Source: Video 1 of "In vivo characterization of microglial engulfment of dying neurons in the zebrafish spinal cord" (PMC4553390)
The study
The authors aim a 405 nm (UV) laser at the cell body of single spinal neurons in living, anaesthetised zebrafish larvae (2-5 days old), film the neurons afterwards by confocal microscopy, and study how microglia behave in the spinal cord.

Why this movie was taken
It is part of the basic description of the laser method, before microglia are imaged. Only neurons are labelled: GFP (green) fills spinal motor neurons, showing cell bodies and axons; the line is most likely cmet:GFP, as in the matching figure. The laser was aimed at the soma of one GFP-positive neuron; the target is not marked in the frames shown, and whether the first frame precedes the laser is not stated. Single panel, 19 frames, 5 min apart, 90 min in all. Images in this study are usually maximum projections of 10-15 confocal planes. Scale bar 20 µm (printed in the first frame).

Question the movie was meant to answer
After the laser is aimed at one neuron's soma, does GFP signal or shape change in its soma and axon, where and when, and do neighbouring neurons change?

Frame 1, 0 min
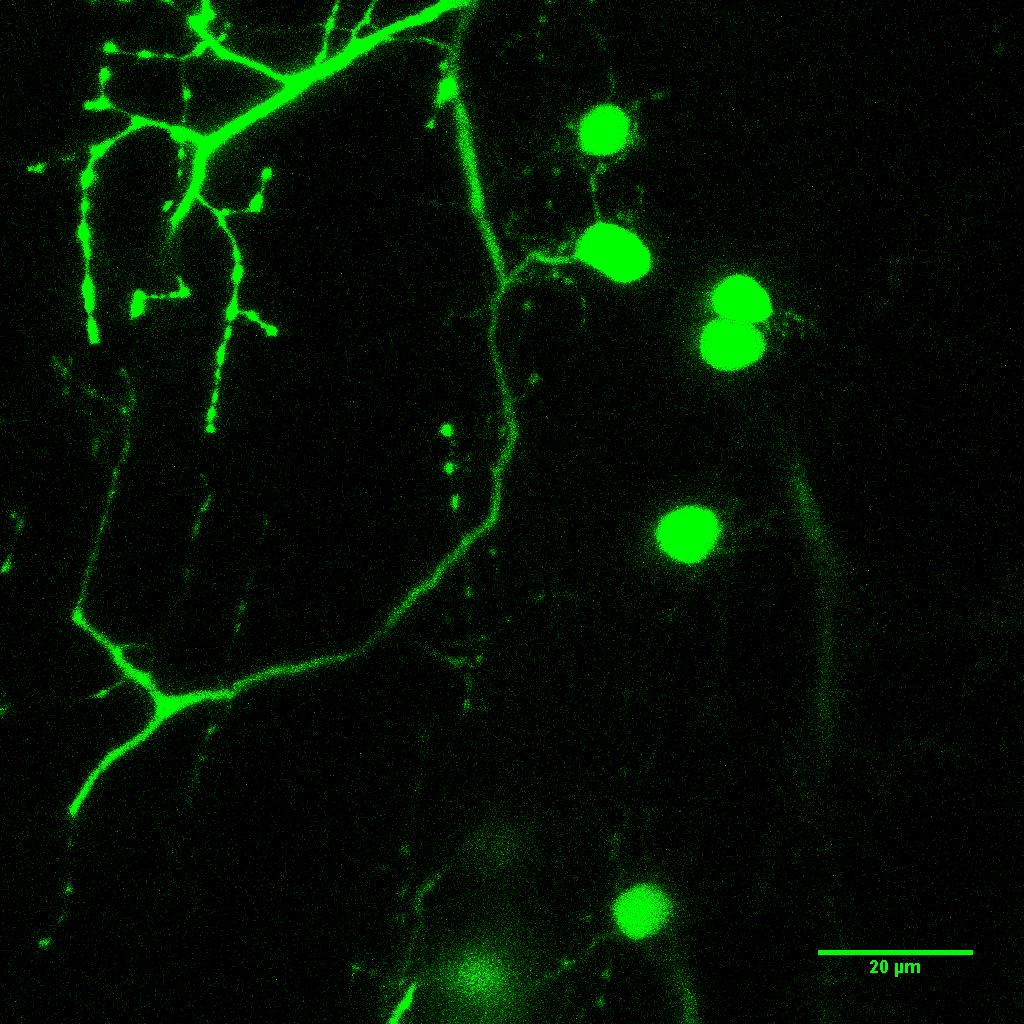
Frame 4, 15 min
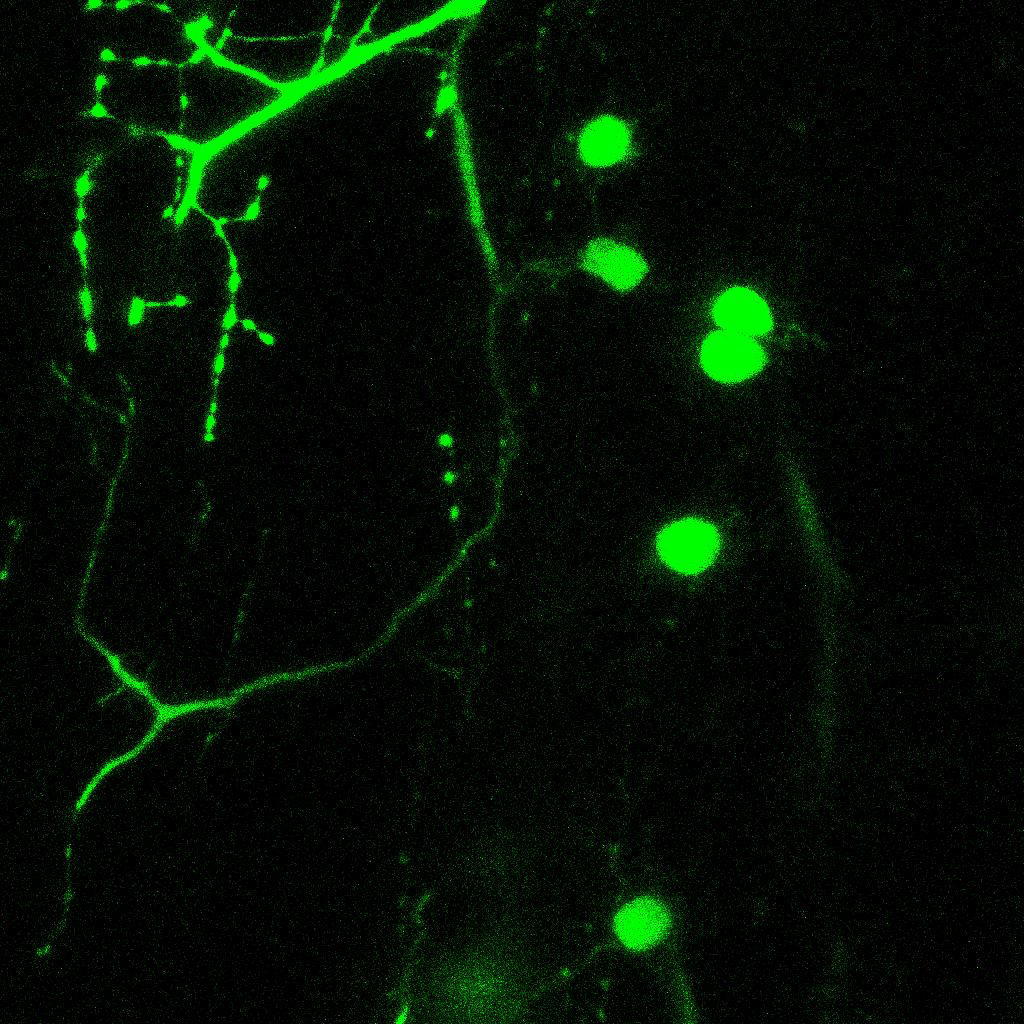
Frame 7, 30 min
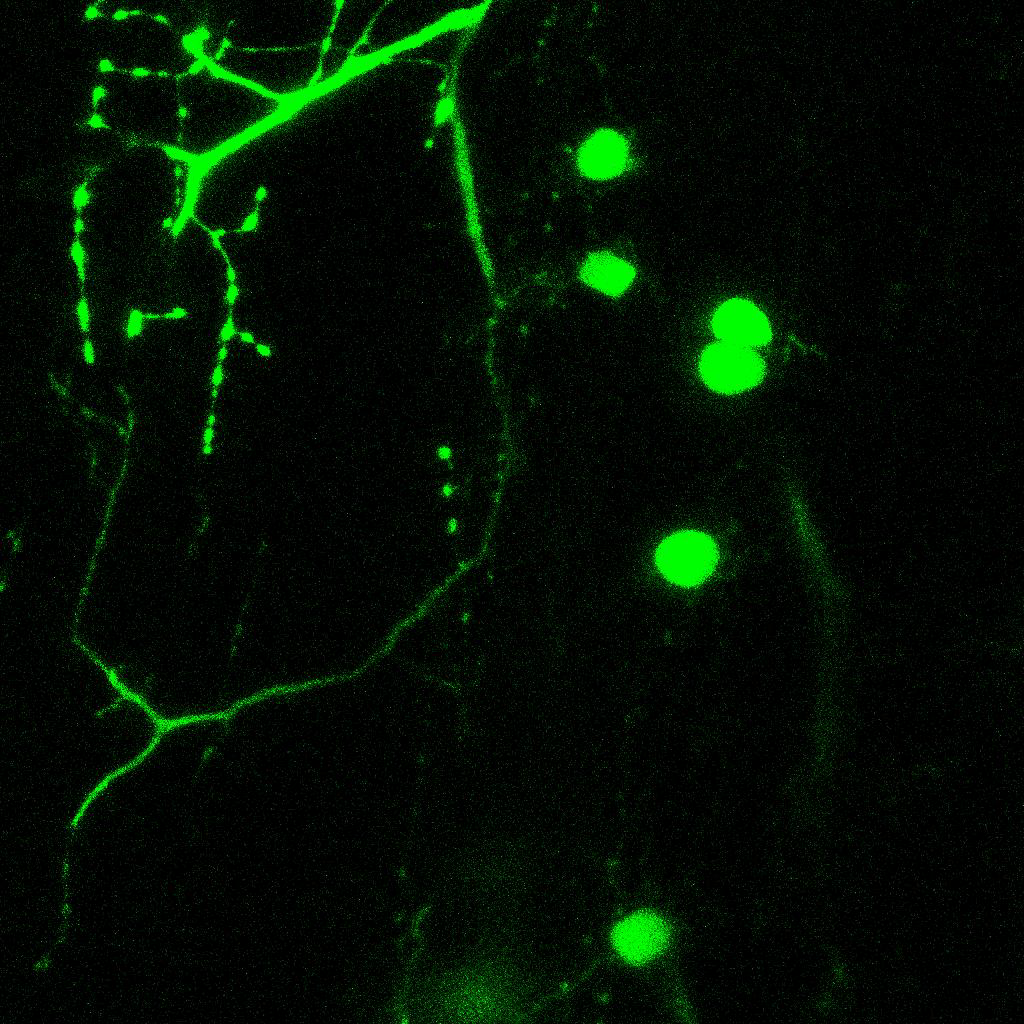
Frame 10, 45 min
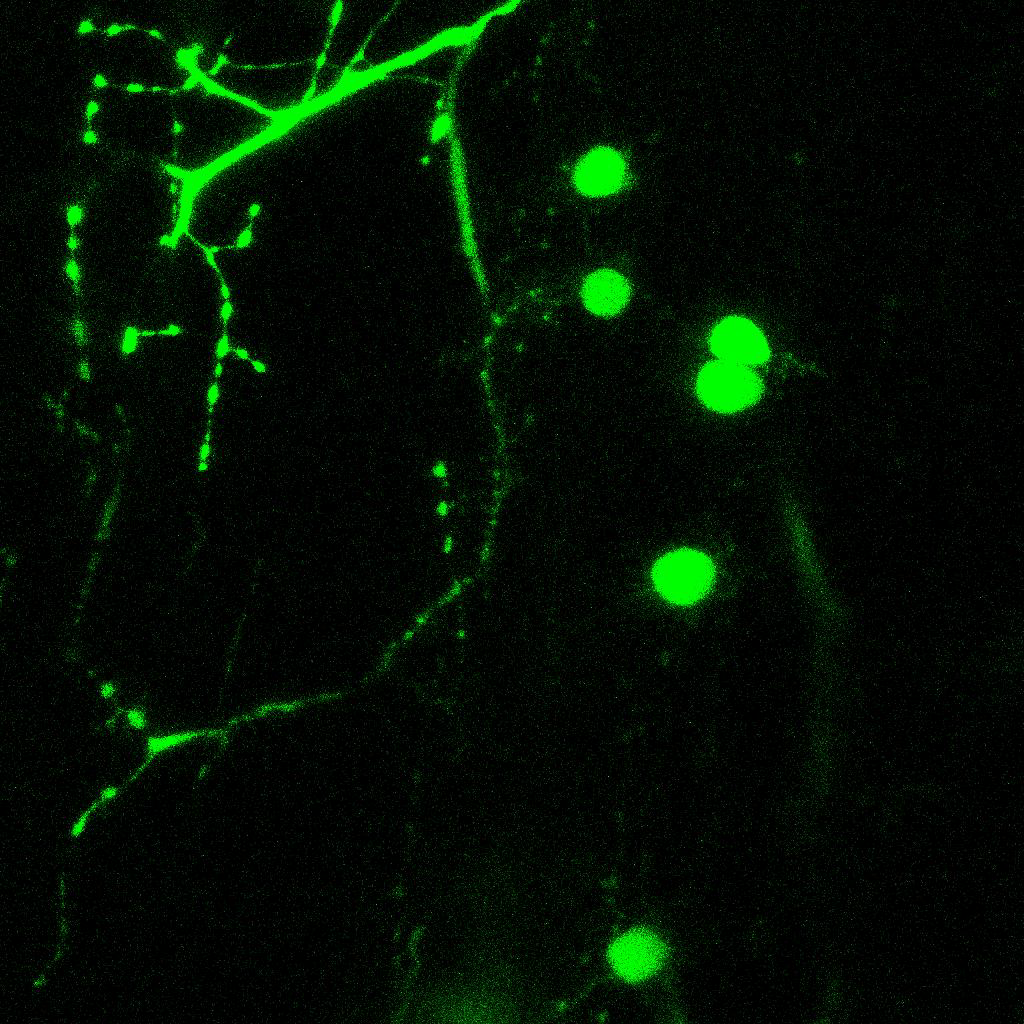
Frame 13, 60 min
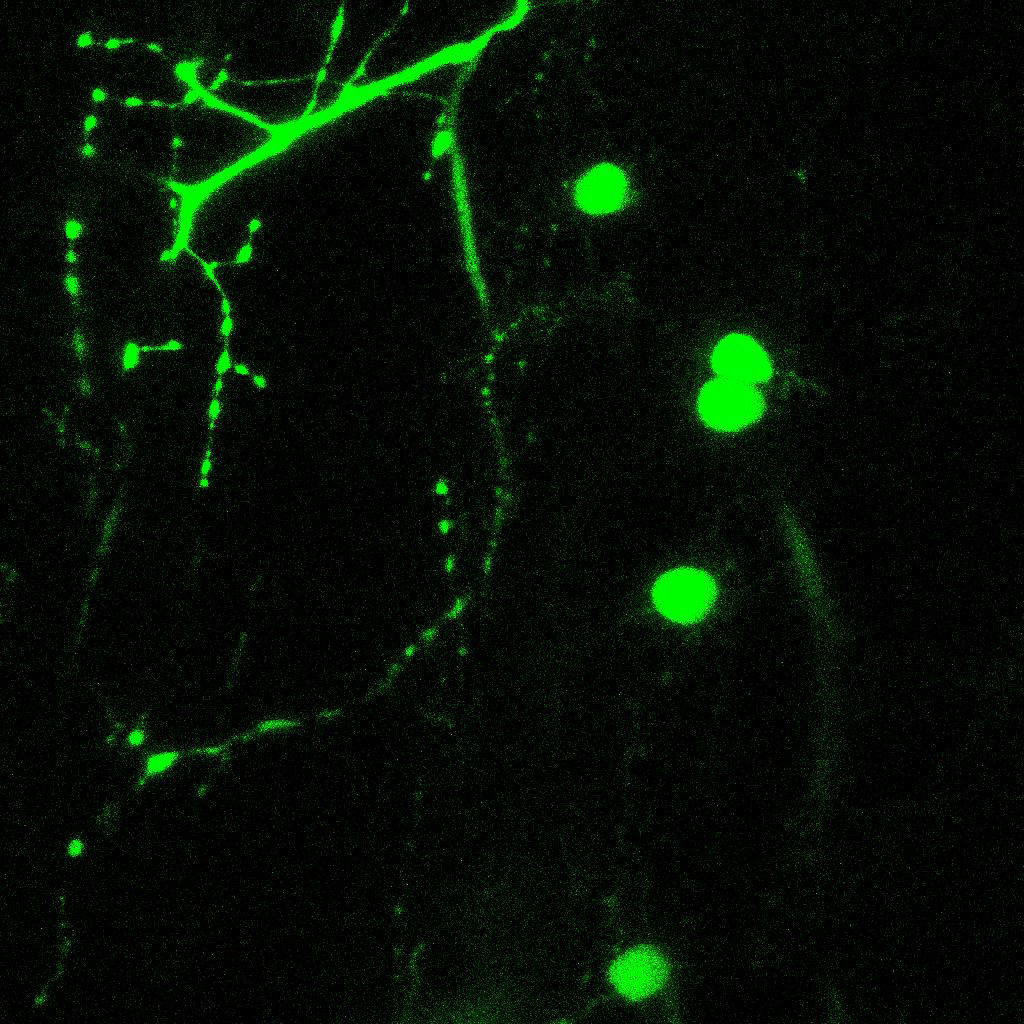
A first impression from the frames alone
Soma GFP recovers strongly although the proximal axon that would have to supply it stays dim. Frames: soma, joining process and near axon are dim at 5 min, while the distal fork remains comparatively bright. The soma then brightens to near the display ceiling by about 25 min, as the axon stays faint and its more distal part appears to fade. Known: free GFP diffuses along neurites within minutes, and shrinkage concentrates it. Inference: distal GFP may be drawn back through the axon, but a thin axon holds limited volume beside a soma. Recovery from acid quenching of GFP or from a reversible dark state could contribute. If so, the early dimming reports a transient chemical change in the cell as well as bleaching.

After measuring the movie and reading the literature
Laser-dimmed neuron brightens again, probably by refilling
In one fish motor neuron dimmed by a UV laser, the cell body brightened about threefold within a few frames; shrinkage and unbleached GFP draining in from its own axon explain most of this more simply than a reversible chemical change, though that was not tested directly.

What is untested comes first. Whole-cell GFP conservation, the first reader's own criterion, cannot be measured in clipped maximum projections, and none of the five movies opened carries a pH sensor, a harmless bleach or a second free fluorophore. Everything below concerns one neuron.

Seen. The soma is clipped bright in frame 1, dim in frame 2 and bright again by frames 4-6, then rounds up and vanishes between frames 10 and 11. Neighbouring somata hold steady. Allowing for clipping, core intensity rises from 104 to about 317 while area falls about a third. Shrinkage gives roughly 1.8-fold and content roughly 1.7-fold.

The axon profile explains how a dim proximal axon can supply a soma. After the laser, dimming is graded: a quarter of the starting signal beside the soma, half proximally, three quarters or more at the distal fork. By frame 6 the fork arms lose 26-31%, while seven control neurites change by -6 to +10%. The proximal axon changes little, as a conduit would. This pattern resembles fluorescence recovery after photobleaching, in a cell that is also shrinking.

Inferred, and imperfect. Visible axonal loss covers 23-91% of the estimated somatic gain. A diffusion model reaches at most 1.41-fold by 5 min where 1.56-fold was measured, and predicts more distal loss than was seen. Faint branches beyond the fork did not fade, and one very faint control fell 28%. So GFP already in the soma, or relief of acid quenching, may contribute. A lasting dark state is less likely: none of six dimmed bystander somata in Video 4 regained its level by frame 4, although one trace rose later beside a saturated cell.

Repeats. None of the four other movies opened shows recovery; in Videos 4 and 5 the target is gone by the next frame.

The paper. It reports shrinkage and final loss and calls the dose one that causes 'irreversible loss of fluorescence'. Figure 2, the only figure of this experiment, skips the dim frames and shows a partly recovered soma at 49 min. Its 63 min panel matches movie frame 10, nominally 45 min, so the stated interval may be too short.

Novelty. Exchange of soluble protein between axon and bleached soma is known in culture (PMC7366827). What remains is an accidental case in one dying neuron in vivo, and a caution: in this cell, early dimming should not be read as the moment of death.

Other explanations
1. Transient acid quenching in the soma as a substantial contributor: about 13%; untested, no pH readout. For: EGFP is pH sensitive (established knowledge); budget and model both leave a gap. Against: does not predict the graded axon or distal loss.
2. Reversible GFP dark state: about 7%. Against: reported switching is on seconds (PMC4169462). In Video 4, of 6 bystander somata that dimmed at frame 2, none regained its pre-laser level in frames 2-4 (changes over frames 2-4 from -15% to +11%). Counter-measurement: one of the 6 ('uprightR') read 205, 163, 155, 139, 166, 183 and then 210-228 from frame 7; its fixed region adjoins a saturated cell, so drift is likely but not proven. Different GFP line and lower dose, so this weakens the rival and does not exclude it.
3. Unbleached GFP within the soma (nuclear or out of plane) redistributing: about 7%; would explain the fast first step; inseparable in a projection.
4. Shrinkage alone: about 5%. Against: content still rises about 1.7x, with the sphere and clipping assumptions.
5. Focus or display artefact: about 3%. Neighbour somata steady in area and brightness, though they are clipped.

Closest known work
Nearest, opened in passages: PMC7366827: repeated soma bleaching in cultured neurons drains soluble 27 kDa mCherry from the rest of the cell, with the axon initial segment slowing exchange over minutes. Same: soluble protein exchanged with a bleached soma. Differs: culture, healthy cells, no shrinkage. Its barrier result also counts against rapid refill here. 
PMC6096729 (opened in passages): same laser method in zebrafish motor neurons; bleaching around the beam measured; eGFP-TDP-43 moves into the axon in 2 of 10 cells, the opposite direction, over hours.
PMC4169462 (opened in passages): GFP photoswitching as a FRAP artefact, on seconds.
PMC2868057 (abstract opening only): alpha-synuclein-GFP mobility in vivo.
Left as new: only that, in one dying zebrafish motor neuron in vivo, soma signal recovered several frames after an ablation dose, with distal axonal loss. Eight searches found no report of this, which is a limited search.

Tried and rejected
Raw projected sums looked like conservation (axon -252k, soma +212k); rejected because the soma is clipped and thicker than the optical section, and replaced by a range. Video 5 bystander traces and late Video 4 traces drift with fixed regions and were not relied on. Video 2 rejected as a second-fluorophore test (membrane-bound marker). Joining-process sums include soma edge and carry little weight. Faint branch boxes are reported, though too noisy to decide.

